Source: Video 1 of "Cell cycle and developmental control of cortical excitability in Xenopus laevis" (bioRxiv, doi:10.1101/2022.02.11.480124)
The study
The authors film filamentous actin (F-actin) in the cortex, meaning the plasma membrane and the cytoplasm just beneath it, of living frog oocytes, activated eggs and early embryos, and measure how the signal behaves over time.

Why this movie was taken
It is a basic example of what the F-actin probe shows in an embryo, before the comparisons in the rest of the paper. It shows an approximately stage 5 embryo, in interphase according to the matching figure, with no drug treatment described. The embryo expresses GFP-UtrCH, which labels F-actin; brighter grey means more probe signal. There is one panel, a confocal maximum-intensity projection taken with a 60x objective, the embryo being gently pressed under a coverslip. The printed clock is in min:sec and runs from 00:00 to 06:15 over 76 frames, so about 5 s per frame. Scale bar 50 µm.

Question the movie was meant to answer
How is cortical F-actin distributed in the early embryo, and does that distribution change over several minutes, and if so, how?

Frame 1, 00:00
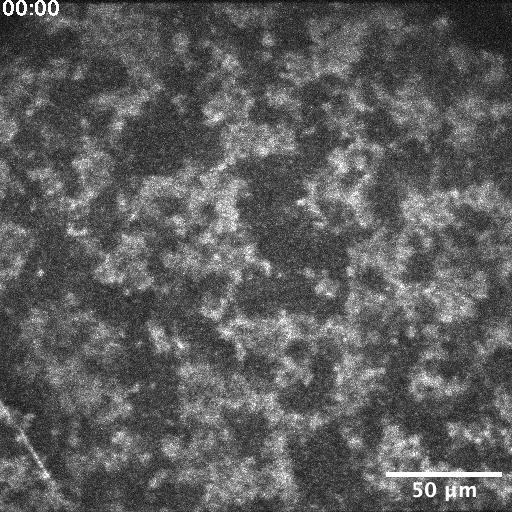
The cortex of a roughly 16-cell frog embryo is a thin layer of actin filaments under the plasma membrane, which supports the surface and supplies material for cleavage furrows and cell contacts. Its filaments are continually assembled and taken apart. GFP-UtrCH binds F-actin, so brighter signal reports more filaments, though not whether they are newly made or simply older and persisting. In activated frog eggs and other embryos, Rho GTPase promotes actin assembly, and F-actin in turn helps bring in Rho's inhibitors; this delayed negative feedback can produce travelling waves. The movie tests whether the interphase cortex here holds a fixed actin pattern or keeps remodelling it over minutes.

At the start, the cortex is already strongly uneven. F-actin-rich patches and branching bands, often 10–30 µm across, border F-actin-poor areas, the largest some 40 µm long. These lie within the surface of what is probably one very large blastomere, so the pattern is subcellular and does not outline cells. The one thin, straight actin line, at the edge of the field, is probably a border with a neighbouring blastomere. No cytokinetic furrow is evident, consistent with interphase. The patches could be snapshots of waves or stable domains; one frame cannot tell.

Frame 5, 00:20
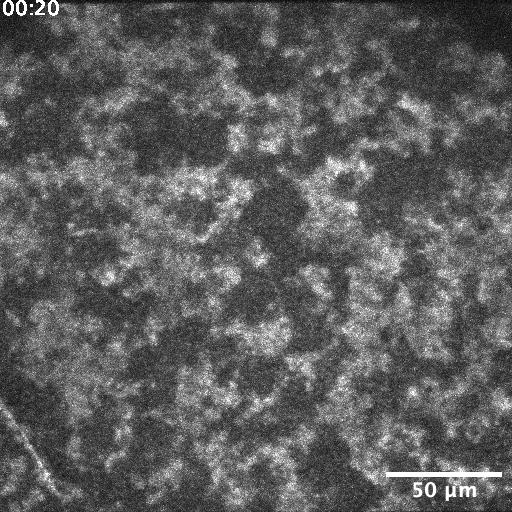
The interphase cortex is remodelling its F-actin within seconds, so this is not a fixed pattern. Losses and gains happen side by side. A continuous F-actin band near the middle of the field breaks, leaving a compact patch and an F-actin-poor gap roughly 15 µm wide beside it. Just above, an open-centred patch fills in over the same 20 s, while another patch further left hollows out and keeps an F-actin-rich rim.

These opposite changes in neighbouring areas are hard to explain by drift or a shift in focus. They fit local filament assembly in some places and disassembly in others, though short-range cortical flow may contribute. The probable cell border keeps its position, and the large F-actin-poor area in the upper left persists, so some features last longer than others.

Rho-driven assembly with delayed inhibition could produce such turnover, but Rho is not imaged here. I see no front moving consistently in one direction, so travelling waves remain unproven.

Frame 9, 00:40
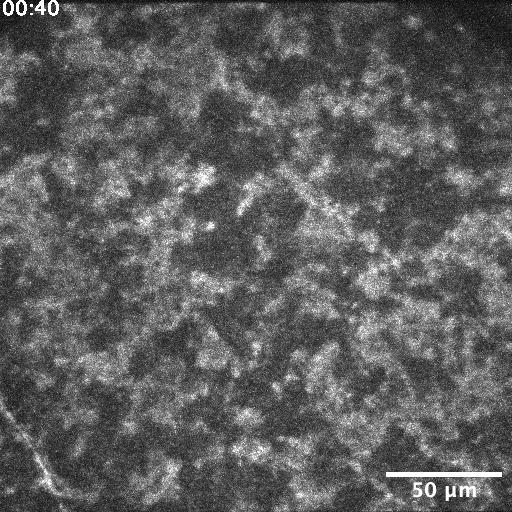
The interphase cortex keeps redistributing its F-actin, and here the losses can be followed step by step. The compact patch below the middle of the field fades and breaks up over the whole 20 s. The slanting band above it loses its lower end first, by about 10 s, which opens the pocket it enclosed. Its surviving part rebuilds on the opposite side, shifting about 5 µm (roughly 0.25 µm/s). Nearby, a small patch only dims in place, which argues against drift of the whole cortex.

Assembly on one flank with disassembly on the other is what a short wave segment would do, and the speed is within reach of Rho/F-actin waves in other frog cells; local flow or separate events could look similar.

The large upper-left F-actin-poor area, which I called persistent, is transient too: its left part regains actin while patches on its right vanish. The cell border stays put, probably because junctional actin is more stable.

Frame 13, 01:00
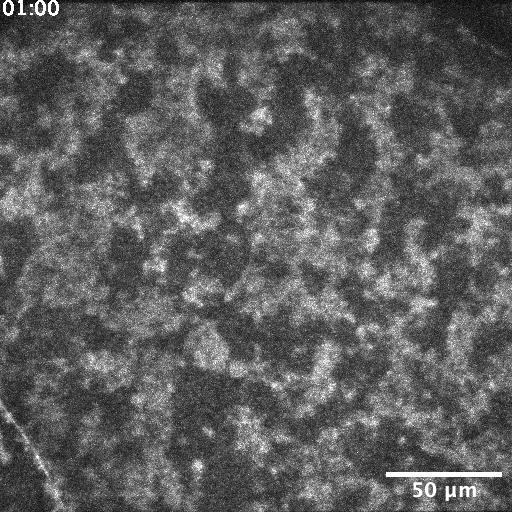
The cortex now assembles F-actin where it had almost none, so a site can pass from poor to rich within about 30 s. The pocket under the slanting band, F-actin-poor since 00:00, fills with diffuse actin, mostly by 00:50, and merges with its neighbours. It is nearly 20 µm wide and fills without an obvious sweeping front, too fast for the slow shift I measured earlier, so filaments probably assemble across it nearly together. A phase wave, in which neighbouring sites activate slightly out of step, could look similar.

Disassembly continues alongside. The compact patch to its left dims in place to a small remnant, while just below it scattered patches join into a curved band. Higher up, actin is lost around another patch, leaving it isolated. Sites that switch at different times in opposite directions suit local assembly followed by delayed inhibition, but one filling does not establish a rhythm.

The cell border persists, although the curved actin strand at its lower end disappears.

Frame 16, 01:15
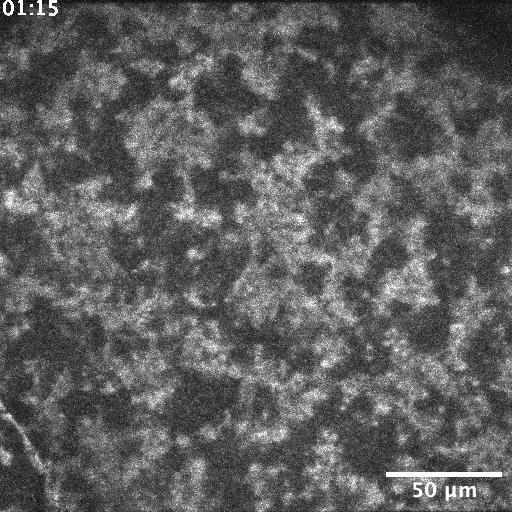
The cortex now assembles and loses F-actin side by side at a scale of 10–20 µm, so each area seems to run on its own timing. Right of the middle of the field, a hooked band, the patch beside it and a small wedge below join, mainly within 10 s, into one triangular domain. Filaments probably assembled between them, though local contraction could also draw them together. Just beneath, an F-actin-poor area widens to about 20 µm as the upper end of a neighbouring band disappears.

Other bands thin rather than travel: the one beyond this gap loses its outer flank but keeps its inner edge, and a rod-shaped patch to the lower left breaks up in place. One-sided loss without matching gain is not a moving wave segment, and suggests disassembly outrunning assembly, as delayed inhibition would predict.

The filled pocket under the slanting band remains F-actin-rich. The cell border is retained but becomes wavier, possibly as tension along it changes, so it is stable without being rigid.

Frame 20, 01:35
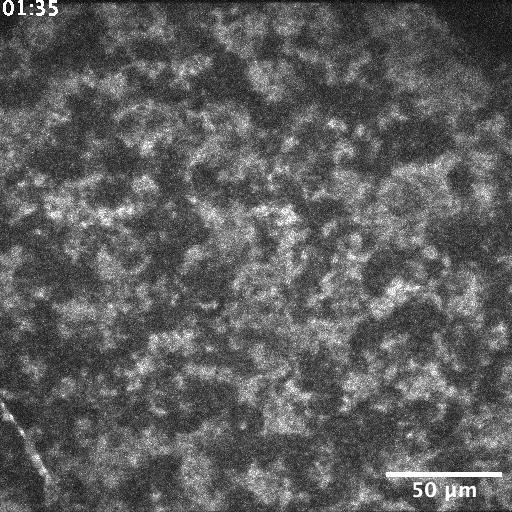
The cortex now dismantles a domain it had only just built. The triangular F-actin domain keeps its form until about 01:20, then loses its upper interior and lower flank, leaving a bent band by 01:25 and a shorter slanting ridge by 01:35. The domain lasted only 15–20 s, yet the ridge stays nearly in place and remains F-actin-rich. Narrowing from both sides fits net disassembly better than a travelling segment, although contraction could help concentrate actin in the ridge. Below it, the F-actin-poor area spreads as a patch shrinks and a neighbouring band fades.

Just above, the opposite happens: separate bands and gaps merge into a diffuse F-actin-rich domain about 35 µm across. It fills gradually without a clear front, suggesting distributed assembly. Farther left, a broad patch of similar size thins inside, leaving a partial rim. Such centre-first loss would be expected if inhibition lags assembly, but the inhibitors are not imaged.

The cell border persists and straightens, supporting the idea that its actin is regulated separately.

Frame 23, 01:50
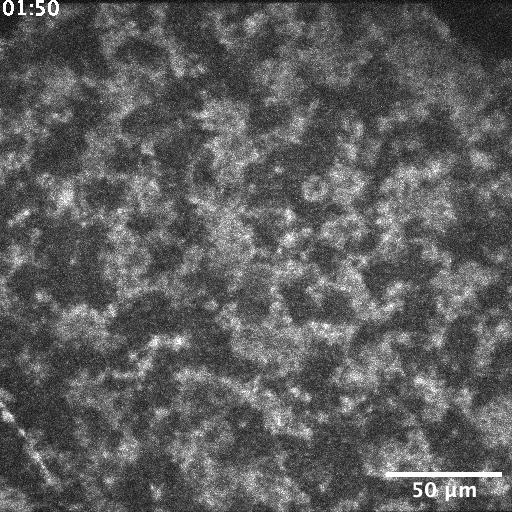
The cortex now organises some of its F-actin turnover into rings, with assembly around an F-actin-poor centre. Above the middle right of the field, an open arc gains its missing side and by 01:45 forms a ring about 10 µm across. The ring persists to 01:50 without clearly widening, so it is not yet evidence of an expanding wave. Local activation around a still-inhibited centre could produce it, as could actin around a membrane structure, which this probe cannot distinguish.

Below, a diffuse domain clears from inside: two gaps open and nearly merge into an F-actin-poor area about 30 µm wide, while its lower rim gains actin. This strengthens the case for centre-first disassembly. The neighbouring ridge finally breaks up, and the F-actin-poor area beneath it, spreading until 01:35, begins to refill as a small patch grows into a broader domain.

The larger domain above outlasts the triangular one, so lifetimes vary between sites. The cell border remains.

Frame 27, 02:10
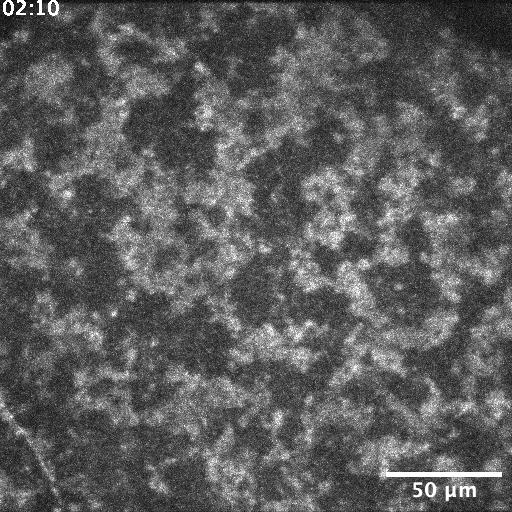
The cortex now returns towards the pattern it had about two minutes earlier, so its turnover is beginning to look rhythmic. The F-actin-poor area at the centre at 00:00, which had filled by 01:15, is poor again by 02:10, and across the cortex rich and poor sites now tend to match their state at 00:10 and to be the reverse of 01:10. Repeated local activation with delayed inhibition would do this.

Right of the middle of the field, a hooked band loses its inner arm by about 02:00, leaving a small spot. Across the widening poor area, patches thicken and join a lower band into a curved rim around a cleared centre about 30 µm across. The rim connects without spreading outward, so it is not an expanding wave. Just below, another domain clears from its lower side.

The small ring reported at 01:50 opens by 02:00 and merges into a lumpy domain, which favours transient assembly over a lasting membrane structure. The bright zigzag strand at lower left disappears within 10–15 s, while the cell border persists and becomes smoother.

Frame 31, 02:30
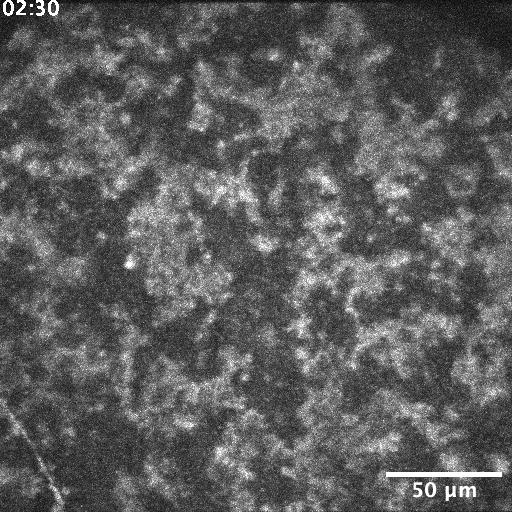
The cortex reworks the rim it built by 02:10 and leaves narrow actin remnants. The rim's right side fades, but its lower band advances into the cleared area while its upper edge thickens, so the cleared centre narrows by several micrometres: a front moving inward, where actin had been lost. The thick band on its left breaks down mainly from 02:20 and ends as a strand only a few micrometres wide between two F-actin-poor areas. Disassembly from both sides could leave such a strand, though contraction could bundle filaments too. The arched edge below also thins to a line and disappears by 02:30.

Further left, a horizontal band loses its left part while two clumps at its right end survive. These now line the neighbouring cleared area, whose outline is therefore partly old actin, not all new assembly.

Near the right edge of the field, a compact patch hollows into a faint ring, about 10 to 13 µm across. Centre-first loss recurs, and its slight, steady widening fits a slowly spreading wave. The cell border persists.

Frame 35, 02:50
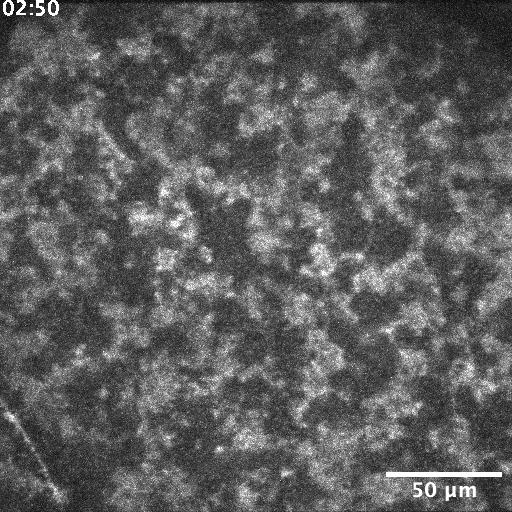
The cortex now carves broad F-actin domains into compact islands. Left of the middle, a diffuse domain about 40 µm wide stays whole until 02:35, thins inside from 02:40 and by 02:50 is reduced to separate clumps, some brighter than the original sheet. Uneven disassembly could leave these islands, but their gain suggests continued local assembly or contraction that concentrates filaments.

In the lower right, actin loss and gain share a boundary. A band above an F-actin-poor area loses its lower end and thins to a short remnant, so the area spreads upward, reaching about 25–30 µm. On its left, scattered actin fills into a solid domain by 02:45, while a second gap opens below through formerly diffuse actin and leaves a hooked edge. Here clearance spreads, as expected if inhibition locally outpaces assembly.

The narrow strand reported at 02:30 loses its sharp outline but stays F-actin-rich and shifts about 2 µm leftward, roughly 0.1 µm/s, so it behaves as a slow wave segment rather than a fixed remnant. The cell border persists.

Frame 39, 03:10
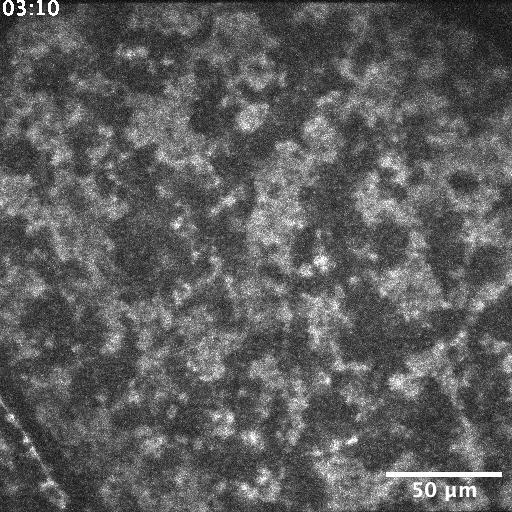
The cortex now merges neighbouring cleared areas while linking the actin around them into bands. In the lower right, the short remnant between two F-actin-poor areas disappears by 03:00, leaving one area 35–40 µm across. Its left edge, the solid domain formed by 02:45, is eaten back to a narrow strand, and its upper edge fills into a broad wedge.

Below, separate patches join by 03:05–03:10 with the slanting band at the right into a line roughly 60 µm long. The left part does not link in place: its crest advances about 7 µm in 20 s, roughly 0.3 µm/s, while the band at the right shifts a few micrometres the other way. The line is therefore made of moving wave segments that have met end to end, and need not be a cable under tension.

Left of the middle, most compact islands vanish and a gap about 30 µm wide opens. Beside them the central domain fills for the second time, about two minutes after its first filling near 01:15, again out of step with its neighbour.

The cell border becomes beaded again, and its lower end opens into a small loop, possibly by local junction remodelling.

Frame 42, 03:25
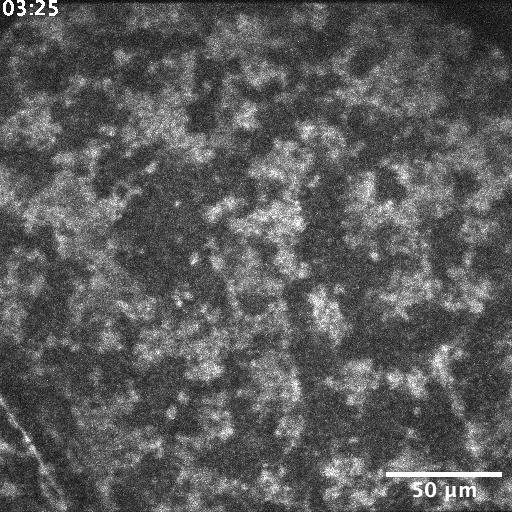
The cortex now brings two F-actin crests together and dismantles the 60 µm line almost as soon as it has formed. The line's upper right end fades first, by 03:15, and its middle gives way by 03:20, leaving two clumps and a slanting strand.

Left of the cleared area, the strand that has been creeping leftward meets a crest from the other side. About 8 µm apart at 03:10, they are one by 03:15, and the merged actin brightens into a dense island about 25 µm long. Convergence of two assembly fronts explains this better than contraction of a single strand. Just below, faint patches fill to form a domain about 20 µm across.

Farther up and right, an open arc closes by 03:15–03:20 around a hole about 10 µm wide. Its left rim then lies about 3 µm farther out as the lower rim blurs into neighbouring actin, the slow start of outward spread. Left of the middle, the gap widens to about 40 µm.

The cell border loses much of its beading while its lower loop lengthens into two strands, perhaps as the junction remodels.

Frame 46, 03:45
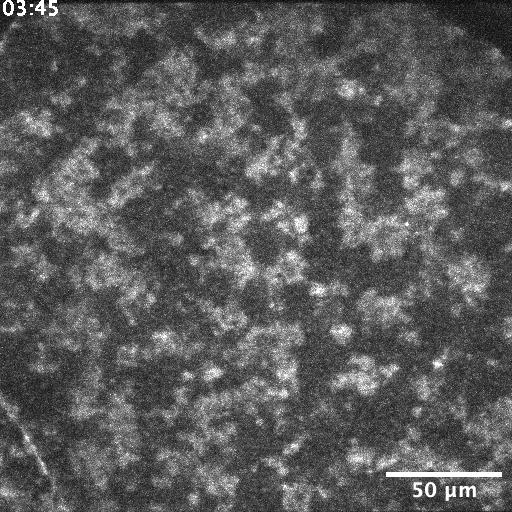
The cortex now spreads a ring of F-actin outward, the clearest travelling wave so far. Above and to the right, the ring's hole enlarges and opens at the top, leaving a U-shaped band. Both arms and the base lose actin on the inner side and gain it on the outer side, so the cleared width between the arms grows from about 20 to 32 µm, each arm moving roughly 0.2–0.3 µm/s. No sheet of cortex is carried along, since neighbouring features keep their places; this is assembly in front and disassembly behind.

The dense island holds its shape until 03:30, thins centrally by 03:35, and by 03:45 is two compact clumps roughly 20 µm apart at its former ends. It brightened where two crests met and was then lost, as when Xenopus cortical F-actin waves collide and cancel (PMC10918254).

The central domain also hollows, opening a gap about 15 µm wide, while the large gap to its left partly refills.

The cell border loses its lower loop by 03:35, so that remodelling was transient.

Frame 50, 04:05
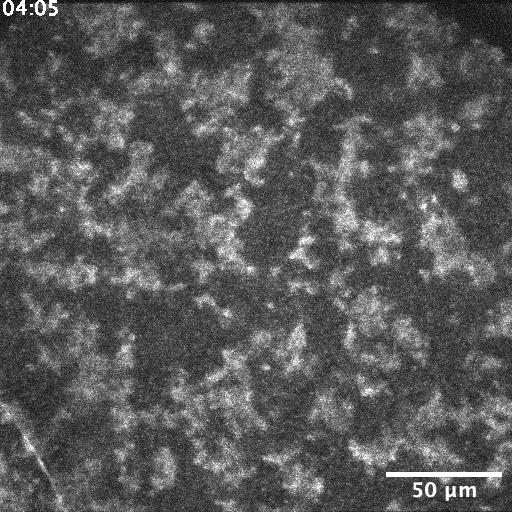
The cortex keeps spreading its U-shaped wave while enlarging the gap in the central F-actin domain. The upper right rim of that domain is mostly gone by 03:55, the right rim narrows to a strand and then a small clump, and the cleared area reaches about 25 by 40 µm. Its left rim shifts only a few micrometres, so this clearing is one-sided.

The U's left arm moves outward by a further 3–4 µm and part of its base by about as much, slower than before, while the rest of the lower lobe thins and breaks by 04:05. The wave therefore advances unevenly, some segments dying as others continue. The two clumps below it also shrink, while actin builds beside them into a loose partial ring. Farther right, patches join by 03:55 into a slanting band about 40 µm long, filling a former gap.

Left of the middle, the older gap fills with diffuse actin while a new one nearly 40 µm wide clears below it. This alternation fits locally timed assembly and delayed inhibition, though the latter remains inferred. The cell border persists.

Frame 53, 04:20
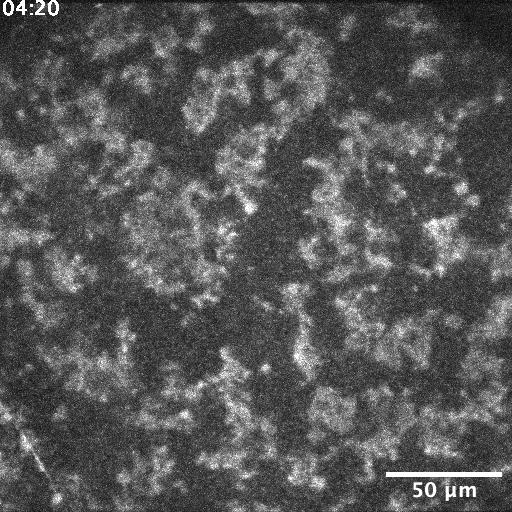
The cortex reverses part of its pattern within 15 s, filling a poor site while emptying the rich one beside it. Right of the middle, the loose partial ring gains diffuse actin across its centre, as its dense upper patch thins inside, leaving mainly its left edge and a thin upper rim. This exchange over 10–15 µm could be a short wave moving inward or separately timed assembly and disassembly. Just above, the front is clearer: the former U's left arm edges outward by another 2–3 µm and an arc opposite it gains actin, so they now border a cleared area about 40 µm wide, where the hole was 10 µm at 03:20.

The central F-actin domain now loses much of its left rim too, which breaks into fragments while one patch condenses into a bright spot. The gap merges with the cleared area below. Along that area's right edge, two patches link by a bridge growing between them from 04:10, forming a strand about 40 µm long.

Farther left, diffuse actin becomes a rounded domain about 45 µm wide as its surroundings clear. The cell border persists, though its lower end thins to a faint stretch and a spot.

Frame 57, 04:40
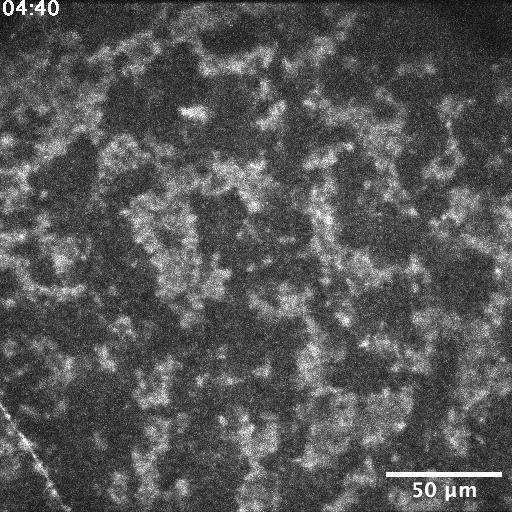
The cortex now dismantles its broad upper F-actin domain, leaving small remnants at what were parts of its body and edge. The domain, about 60 µm across, thins and breaks up from 04:25. Its left lobe shrinks to one compact, bright spot by 04:35, within its former area, while part of the upper rim survives as a band. The spot's gain in brightness suggests contraction or continued local assembly amid net disassembly.

Right of the middle, the spreading wave forms a partial frame around a clearing area some 30 µm wide. Its left arm and its base both move about 4–5 µm farther out in 20 s, roughly 0.2 µm/s, while patches join along the base. The frame is thus an advancing front and not only assembly between fixed patches. Its right side stays broken.

The rounded domain farther left narrows to about 30 µm but becomes denser, with a thinner centre, while two lower-right patches fuse as actin fills between them.

The cell border regains its faint lower end and is a continuous, beaded line by 04:35, so that loss was reversible.

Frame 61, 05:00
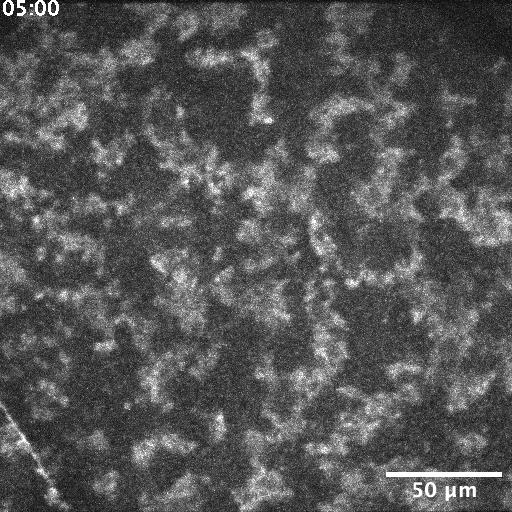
The cortex now breaks up the dense rounded domain left of the middle, while F-actin returns to the cleared area beside it. The domain's upper half thins from 04:45 to a short rod and then a faint trace, leaving a lower clump. Over the same 20 s, separate patches in the neighbouring gap enlarge and diffuse actin blurs its edges, without a visible front crossing between them. This again suits out-of-phase local turnover.

Higher up, the compact spot shrinks to a tiny remnant, so its brightening did not stabilise it. Nearby, a strand fills between the upper band and a slanting patch by 04:50–04:55, producing a bent arm about 30 µm long.

Right of the middle, the spreading frame's left arm moves outward at about 0.3 µm/s. Its base has slowed, gaining only about 2 µm, and narrows to a thin beaded arc as actin disappears beneath it. The arc is therefore the end of a wave front that has run up against a newly cleared, probably still inhibited area. The recently fused lower-right domain also becomes ragged. The cell border persists.

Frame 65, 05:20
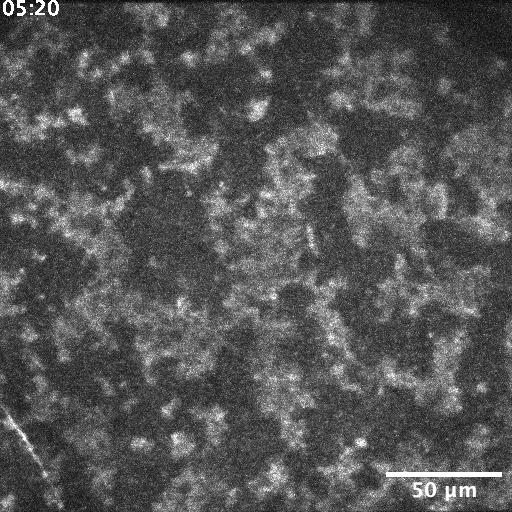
The cortex joins scattered actin patches into one broad central domain while stripping F-actin from the area on its left. Diffuse actin fills between the central patches, mostly by 05:10–05:15, and most patches stay nearly in place, so distributed assembly explains much of the merger. In its upper part, however, two crests that have been approaching from opposite sides are now only about 10–15 µm apart, so converging waves contribute. On the left, an F-actin-poor area opens to about 35 by 45 µm. The clump bordering it loses its upper end as actin fills in below, so its upper edge retreats.

The frame that spread from the small hole of 03:20 ends here. Its beaded base is largely gone by 05:10, and its left arm, still creeping outward, thins to a rod about 12 µm long where it reaches the filling central domain. Frog cortical waves cancel when they meet (PMC10918254), which fits the arm's loss. Behind it, actin refills the place where the ring began. Higher up, the bent arm breaks by 05:10 and shrinks to a compact patch and small spots.

The cell border persists.

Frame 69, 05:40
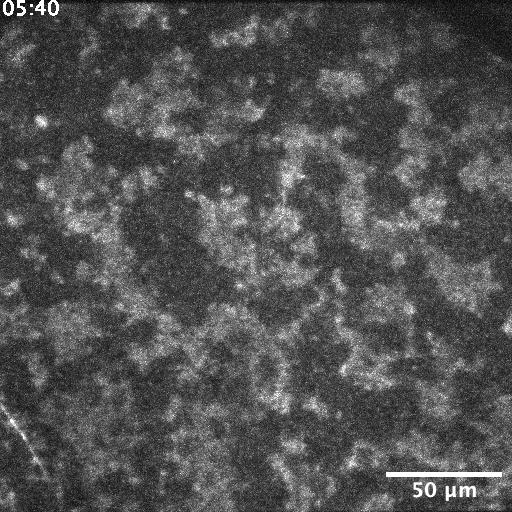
The cortex now repeats an earlier event, clearing a hole in the domain right of the middle and leaving a U-shaped frame by 05:40, at the place where a similar U spread at 03:45. The return after about two minutes suggests that this site fires repeatedly, once its inhibition has worn off. The frame's base thins to a beaded link.

The new central domain stays joined until about 05:30, then gaps open inside it, leaving a left lobe and separate clumps by 05:40. The F-actin-poor area on its left spreads about 10–15 µm along its lower edge. The slanting band below the U narrows from both sides into a thin strand, while a second strand gains actin between two cleared areas by 05:35. Some strands are left where clearances approach each other, but this gain shows that assembly or filament bundling can contribute.

Toward the cell border, compact clumps give way to a diffuse F-actin domain over 50 µm wide. It fills without a clear front, again favouring distributed assembly over flow. The border persists but becomes more beaded.

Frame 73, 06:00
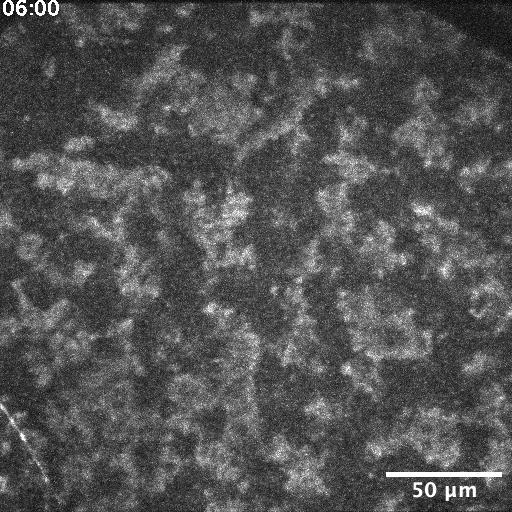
The cortex now closes an open F-actin frame and fills it, the reverse of the centre-first losses seen so often. At lower right, actin extends along the base and meets a small patch on the right by 05:50, enclosing an F-actin-poor hole about 15–20 µm wide. Diffuse actin then fills much of the hole by 06:00, giving a domain about 40 µm across, while the clump below shrinks. Inward spread or assembly after inhibition eases could explain this; no clear front distinguishes them.

Strands also grow. Beside this domain, a narrow slanting strand thickens into a band about 10 µm wide, and higher up a new strand about 45 µm long appears by 05:55–06:00 as part of the neighbouring U-shaped frame dissolves. I therefore gave too much weight to strands as remnants of clearance.

On the left, patches link into a band 65 µm long as actin above and below thins. The cell border persists.

